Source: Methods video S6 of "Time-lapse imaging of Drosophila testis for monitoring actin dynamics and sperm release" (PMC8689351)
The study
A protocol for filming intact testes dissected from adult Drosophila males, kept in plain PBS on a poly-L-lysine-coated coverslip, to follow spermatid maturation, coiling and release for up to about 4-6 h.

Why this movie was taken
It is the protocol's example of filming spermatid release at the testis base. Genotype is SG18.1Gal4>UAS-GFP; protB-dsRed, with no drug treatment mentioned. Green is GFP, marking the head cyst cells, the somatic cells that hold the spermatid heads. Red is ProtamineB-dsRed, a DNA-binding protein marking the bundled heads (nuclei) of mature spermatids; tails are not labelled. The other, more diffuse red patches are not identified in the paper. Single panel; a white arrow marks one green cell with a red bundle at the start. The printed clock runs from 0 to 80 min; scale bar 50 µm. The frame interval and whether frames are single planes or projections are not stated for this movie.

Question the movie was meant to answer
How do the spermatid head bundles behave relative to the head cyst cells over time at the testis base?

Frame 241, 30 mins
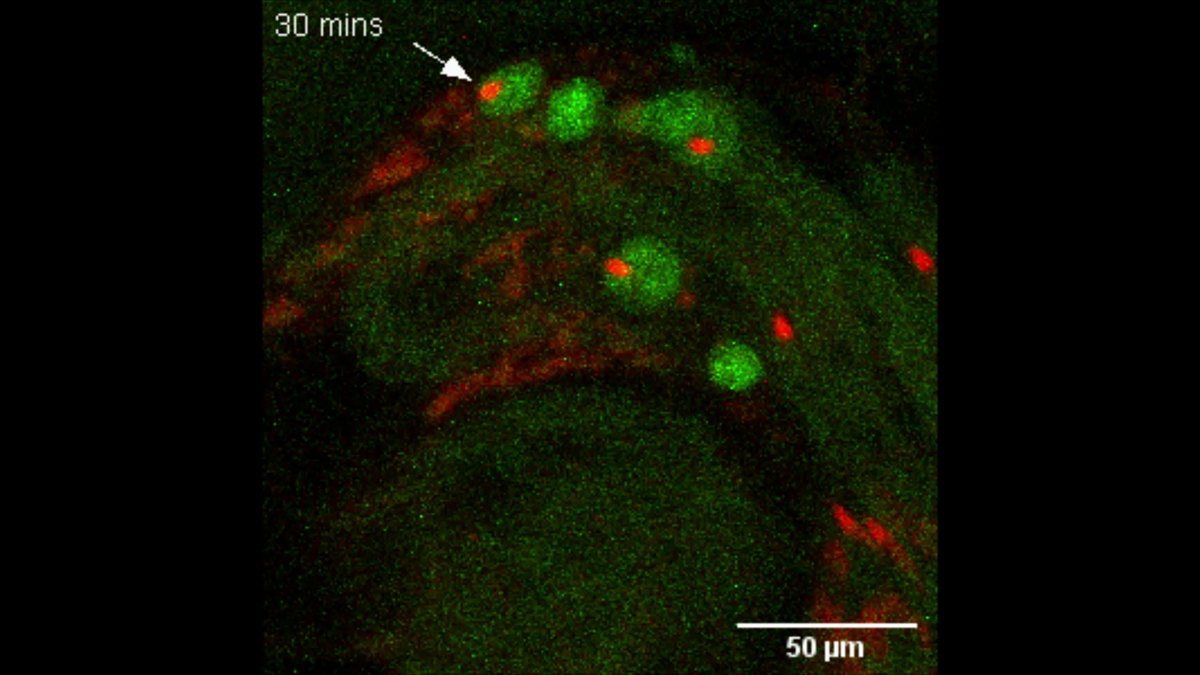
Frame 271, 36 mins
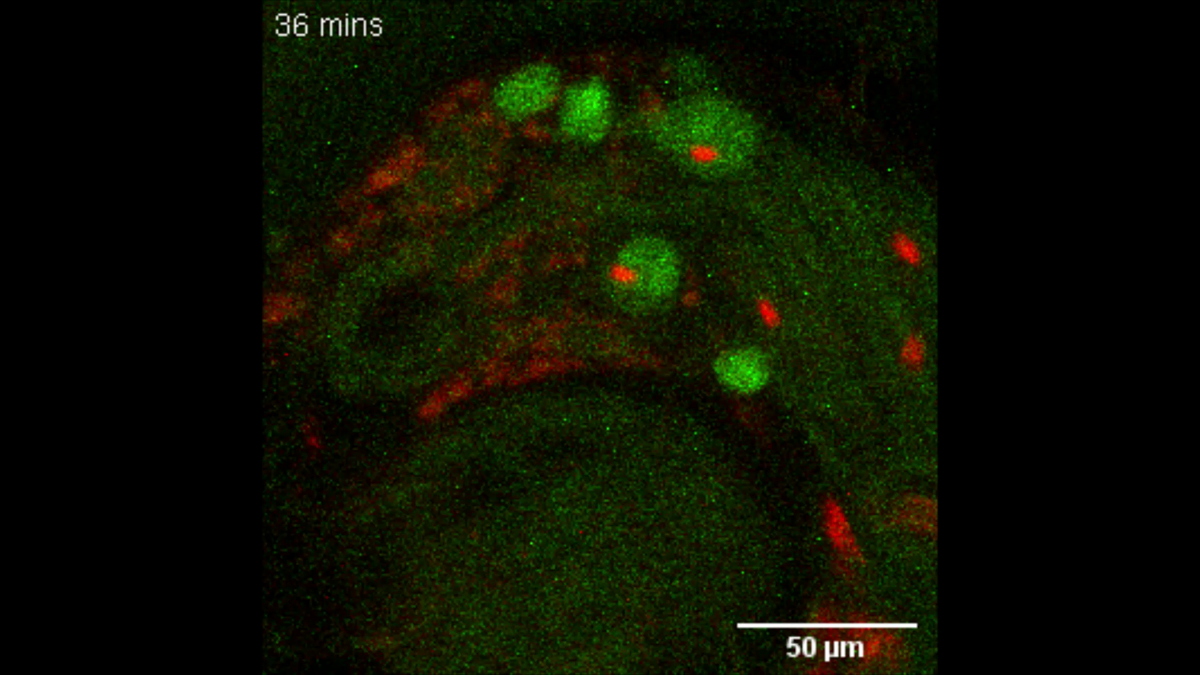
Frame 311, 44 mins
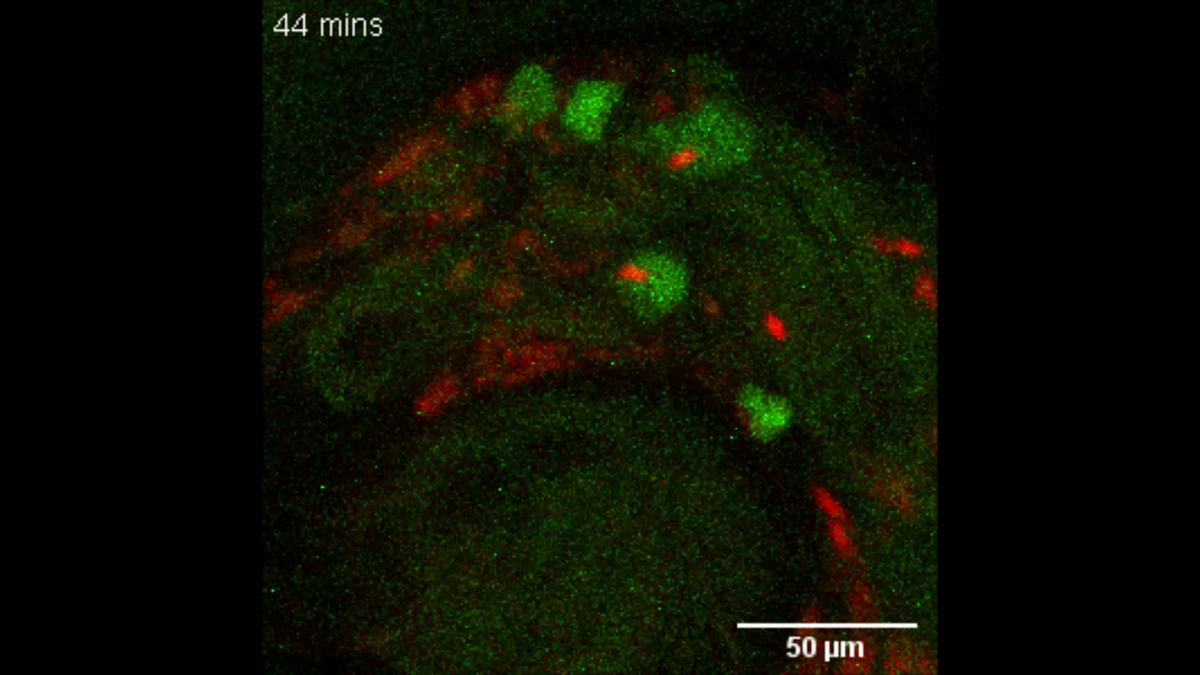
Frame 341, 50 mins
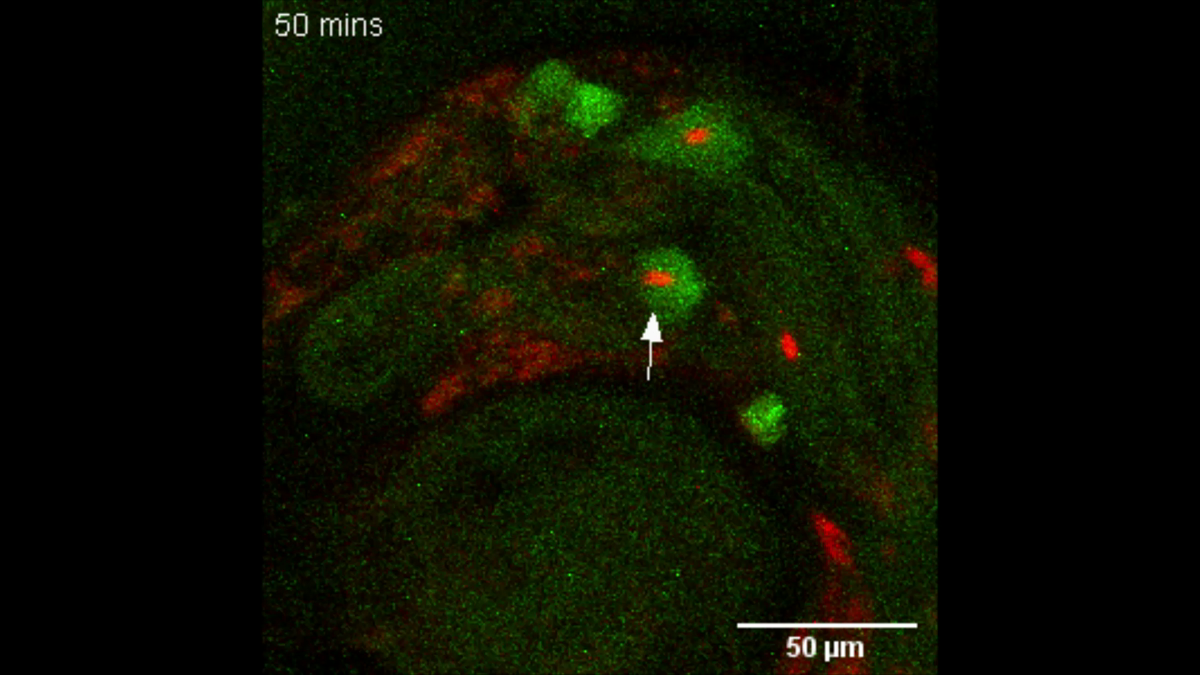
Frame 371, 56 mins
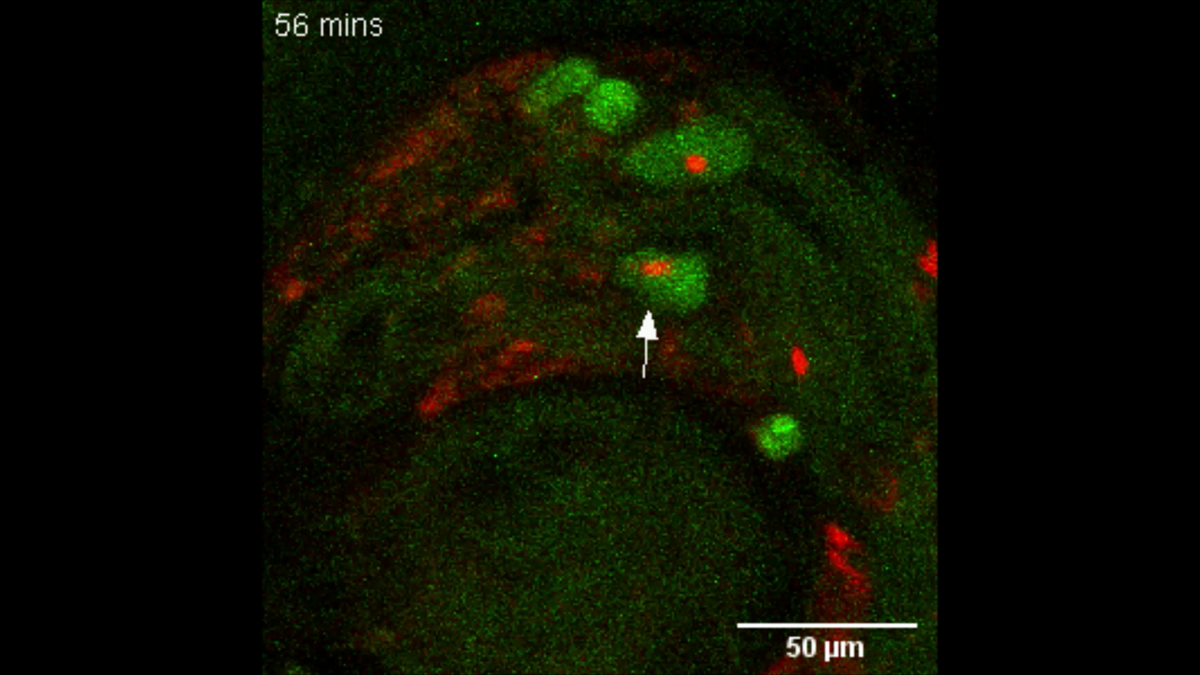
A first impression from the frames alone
A faint ring-and-sleeve structure faces the deeper cyst and is lost at the time that cyst releases. Seen: from about 28 min a weak GFP or autofluorescent ring with a dark core, very roughly 30 µm across, becomes distinct. By 56-60 min it looks like an elongated loop or sleeve whose upper band runs toward the deeper head cyst cell. At 64 min, the frame in which the deeper bundle is first outside, the ring is no longer recognisable, only diffuse signal. The earlier notes do not mention it. Inference: it could be the coiled tails of that cyst inside their tail cyst cell, uncoiling or retracting as the heads leave, or the mouth of the testicular duct. Known: tails coil at the base before release. If it is the coil, the movie records the unlabelled pulling partner. A focus shift between 60 and 64 min is the main alternative, and the tissue also moves then.

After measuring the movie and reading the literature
Faint loop stretches, vanishes before sperm heads exit
In one filmed fly testis, a faint loop about 35 micrometres wide, perhaps a bend in a bundle of sperm tails, creeps for half an hour away from a cell holding sperm heads and is lost from view one time point before those heads are seen outside, a single event in which the surrounding tissue also moves.

The deciding tests could not be run: no tail label, no adjacent planes, no second movie of release. What follows is one loop, lost once.

When fly sperm leave the testis, tails are said to go first and the heads, held in a head cyst cell, are pulled out last. Here the tails are unlabelled. The first reader saw a faint ring near the deeper head cyst cell that seemed to vanish as that cell let go.

The ring is real. In averaged repeats (41 true time points) it is a rounded loop with a dark core, about 30-40 µm across, traceable from about 8-16 min and clear from 26 min. It moves. Its far edge goes from 88 µm from the start of the line at 24 min to 116 µm at 56 min, reaches the field margin at 58, is a remnant at 60 and is gone at 62 min. The heads are at the cell edge at 62 min and outside at 64. They may already shift relative to the cell between 60 and 62 min, so loss precedes visible exit, but not necessarily the first head movement.

A whole-field focus shift is disfavoured: the round body and far flank keep their pattern and a red landmark in the same tissue keeps its brightness. But the change is not confined to the loop. Tissue between loop and cell, and the upper left, also lose their pattern at 56-64 min, and the landmark moves the same way, less far. Movement of the terminal epithelium or a local tilt is therefore a serious rival. The loop survives the other release at 34-36 min; tissue beside that cell changes then, though similar changes occur there later without release.

Identity is inference. Tail-labelled S5B shows similar rings and Figure 1 places curved tail bundles here; a fixed duct mouth should not travel. No continuous link to the deep cell is resolved, other cysts are near, and the heads stay 20-28 µm from the cell, fading, until lost to view at about 72 min, which fits poorly with a simple completed pull.

The source states tail-first release and head retraction; Dubey 2019, the nearest paper opened, says tails lead through the duct. Neither describes this loop in what I read; Figure 3 contains it unmarked, and the remaining figures do not show it. The 2016 release paper was not read.

I conclude that the observation stands with corrected times, and that the tail-coil reading is plausible, unproven and within a known process. A tail label with a z-stack every minute would settle it.

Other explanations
1. Bulk movement or contraction of the terminal epithelium carrying a lobe or lumen edge out and back, head exit being a result of it or a coincidence (30%). For: landmark moves the same way; neighbouring regions also lose their pattern at 56-64 min; whole region slid about 16 µm in the first 18 min. Against: the edge moves more than the landmark (28 vs 12 µm at 24/26-56 min; 30 vs 7 µm at 58-62 min). 2. Local tilt or out-of-plane movement of an intact loop as the sole cause of loss (12%): not excludable in one view; the wider pattern change makes it more credible. Global refocus is disfavoured by round body, flank and landmark. 3. Mouth of the testicular duct (6%): a fixed opening should not travel about 28 µm while the adjacent round body drifts about 1 µm over the whole movie. 4. Noise, compression or display change (2%): the loop persists over more than 15 independent time points.

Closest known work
Nearest opened: PMC6398457 (Dubey 2019, passages read): spermatids pulled back from the head cyst cell with tails leading through the duct; heads retract towards the seminal vesicle in control testes (n=3); cyst rotation brings tails nearer the duct. Same process; heads and cyst membrane are labelled, and no tail loop is timed in the passages read. PMC8689351 (source, opened): same movie, tail-first release stated; loop and its timing not described. PMC2683793 (Desai 2009, passages read): sperm coil inside the cyst and head bundles are held until release; no coil loss timed in the passages read. Dubey 2016, the original release paper, did not appear in searches and was not read; it may already show tail movement. Left as new: only one loop's path and the order of its loss and head exit.

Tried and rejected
Automatic dark-core tracking jumped between spots and was discarded; a leftmost-edge threshold was contaminated at the margin. A kymograph beside the first head cyst cell was unclear. Regional pattern correlation as a release marker was rejected: low values recur without release and spread beyond the loop at 58-64 min; its red-channel part was cut off in the output and is not used. The left margin is brighter at 56-60 min, as expected if the loop reaches the field edge, but this cannot show where it went.

